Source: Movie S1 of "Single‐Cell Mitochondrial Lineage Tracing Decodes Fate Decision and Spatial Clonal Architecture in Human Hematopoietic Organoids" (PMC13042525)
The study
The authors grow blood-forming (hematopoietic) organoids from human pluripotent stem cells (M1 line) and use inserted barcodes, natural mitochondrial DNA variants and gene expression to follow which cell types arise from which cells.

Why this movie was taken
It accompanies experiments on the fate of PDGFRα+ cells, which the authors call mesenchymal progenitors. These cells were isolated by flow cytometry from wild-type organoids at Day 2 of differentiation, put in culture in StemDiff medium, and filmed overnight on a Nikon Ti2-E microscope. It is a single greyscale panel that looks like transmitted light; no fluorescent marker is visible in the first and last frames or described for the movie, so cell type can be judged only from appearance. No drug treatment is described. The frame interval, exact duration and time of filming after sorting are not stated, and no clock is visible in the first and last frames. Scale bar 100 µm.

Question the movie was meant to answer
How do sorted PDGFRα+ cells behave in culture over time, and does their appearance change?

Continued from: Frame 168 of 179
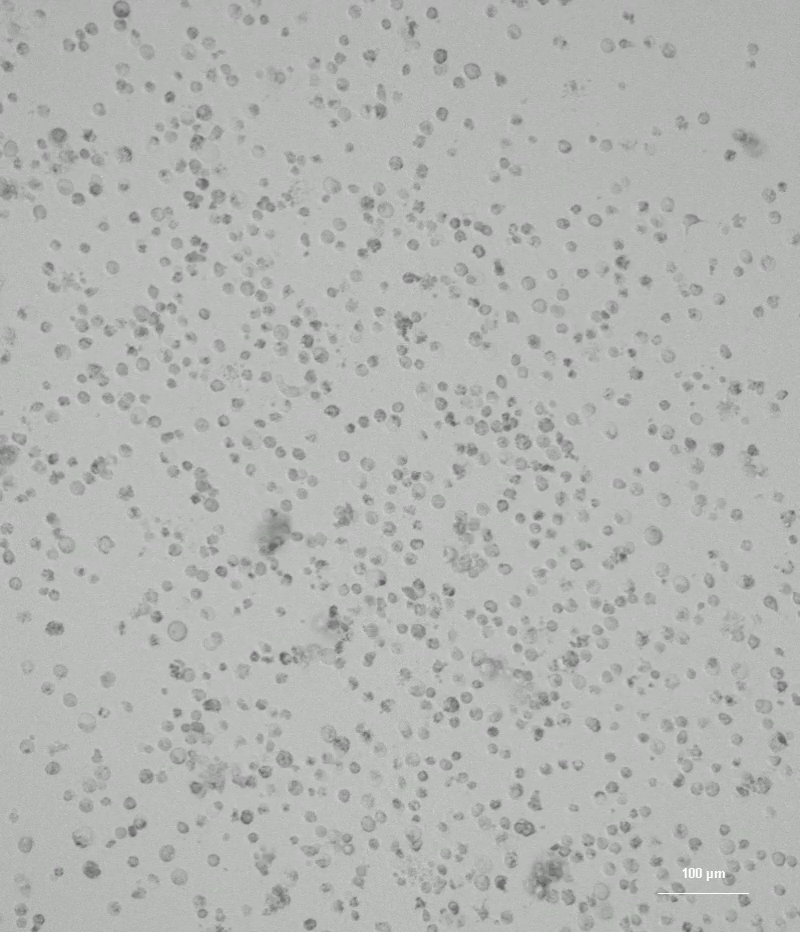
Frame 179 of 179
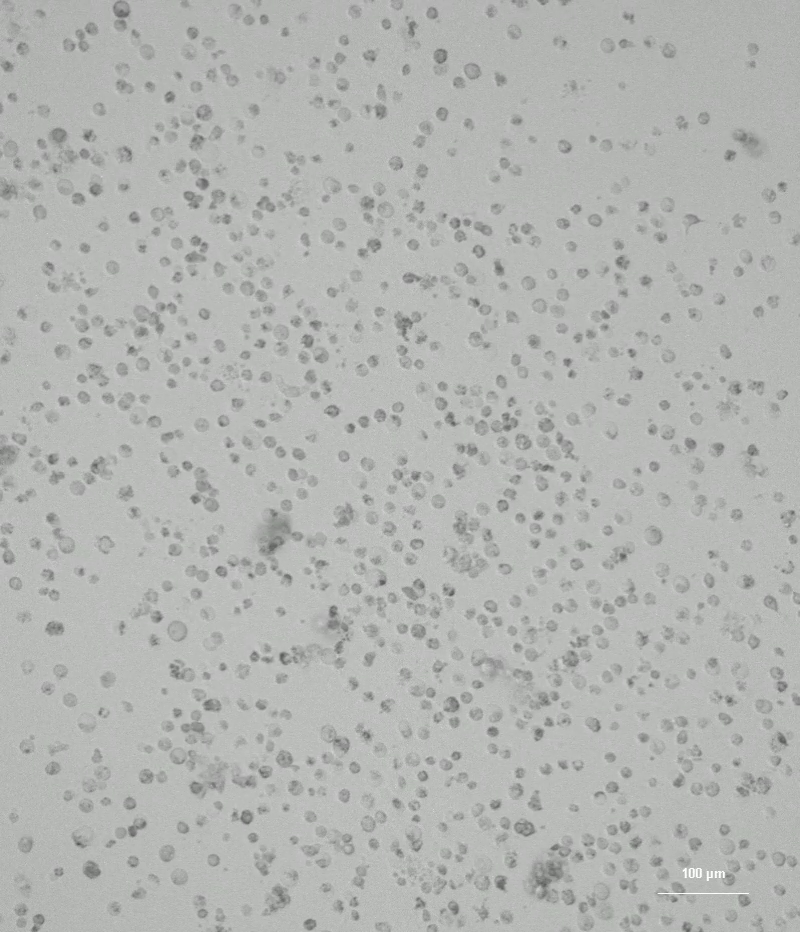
The progenitors did not visibly change over this last interval: the tailed cell toward the right edge keeps its body and processes, the pale curved cell above the dark aggregate keeps its elongated shape, and the pale group right of the aggregate keeps its packing. Loose clumps and rough, blebbed-looking cells are as still as intact ones, so this is again probably one recorded time point held to the end, not a halt in cortical activity or breakdown.

The movie therefore closes with most sorted PDGFRα+ cells still round, separate and unspread. A minority blebbed, some reversibly, and several once-intact cells broke into scattered bodies, probably by apoptosis after sorting. Two cells stayed whole and elongated or branched for much of the film, so adhesion and protrusion were possible here, but adhesion strong enough for mesenchymal spreading was not established in most cells. Whether the rest lacked a suitable substrate, were damaged, or belong to a state that stays non-adherent cannot be told here. Round shape alone shows neither viability nor a blood fate; that would need viability and lineage markers.

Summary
PDGFRα+ progenitors sorted from Day 2 organoids have lost their neighbours and matrix. To regain mesenchymal form, such cells normally need integrin adhesion and actin protrusion; without it, cortical tension keeps them round. Times are frame numbers, as no clock is shown; the film appears to contain only about 15 recorded time points, each held for about 12 frames, so true speeds are unknown.

At frame 1 almost all cells were round and separate, and most stayed so, nearly in place, to frame 179. A minority followed three courses. Some broke up: at least seven cells that began compact ended as scattered bodies. One near the right edge went from round to lobed (24), to a thin strand (48), to separate pieces (84), and one near the top went from star-like (105) to scattered granules (130). Apoptosis after sorting probably explains these. Others blebbed reversibly: one large cell roughened and smoothed twice (12–36, 72–96) before roughening again (120). A very few elongated. One pale cell stretched to about 33 µm (24), compacted (84) and re-extended to about 47 µm (144). Another grew a tail stepwise (48–84), then shifted its body and gained a second process (96), which it kept.

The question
The movie answers this partly. It shows that most sorted PDGFRα+ cells stay round, separate and unspread (compare frames 1, 95 and 179), with a typical shift of only 1–2 µm between time points and no evident division or general migration. Appearance changes in single cells, not as a population-wide shift to mesenchymal form: fragmentation, reversible blebbing, and lasting elongation or processes in two cells. One loose group of pale cells gathered and stayed together while repacking (36–179).

It does not show fate. Round shape fits viable non-adherent cells, including blood-like ones, as well as damaged cells. The softer detail in frame 1 also makes early cortical texture hard to compare with later frames.

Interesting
1. The tailed cell's body moved about 14 µm while its tail tip stayed within about 5 µm (96), and a pale cell elongated, compacted and re-extended (24–179). They may belong to a rare adhesion-competent subset, or be tethered. Confidence is moderate that the tip was anchored, low for a subset, from two cells. Test: image live F-actin and paxillin on fibronectin or laminin, with PDGF-BB or a PDGFRα inhibitor.

2. Rough outline did not predict death: some ragged cells became round again (36, 96, 120) while others fragmented. In freshly plated human embryonic stem cells, reversible blebbing precedes attachment, and cells that fail to attach later bleb apoptotically and die (PMC6414319). The same sequence may apply here. Confidence is high that shape loss was reversible in some cells, low for the cause. Test: film every few seconds to minutes with annexin V and a caspase-3/7 reporter, with and without laminin-521 or myosin II inhibition.

3. Most cells neither spread nor clustered, although fragmenting cells often lay beside intact ones (24–166). Weak integrin and cadherin engagement could reflect the substrate, surface proteins cut during dissociation, or a non-adherent state. Confidence is moderate for weak adhesion, low for its cause. Test: compare coated and uncoated wells, measure surface integrins and cadherins, and stain for CD34, CD43 and VE-cadherin after filming.

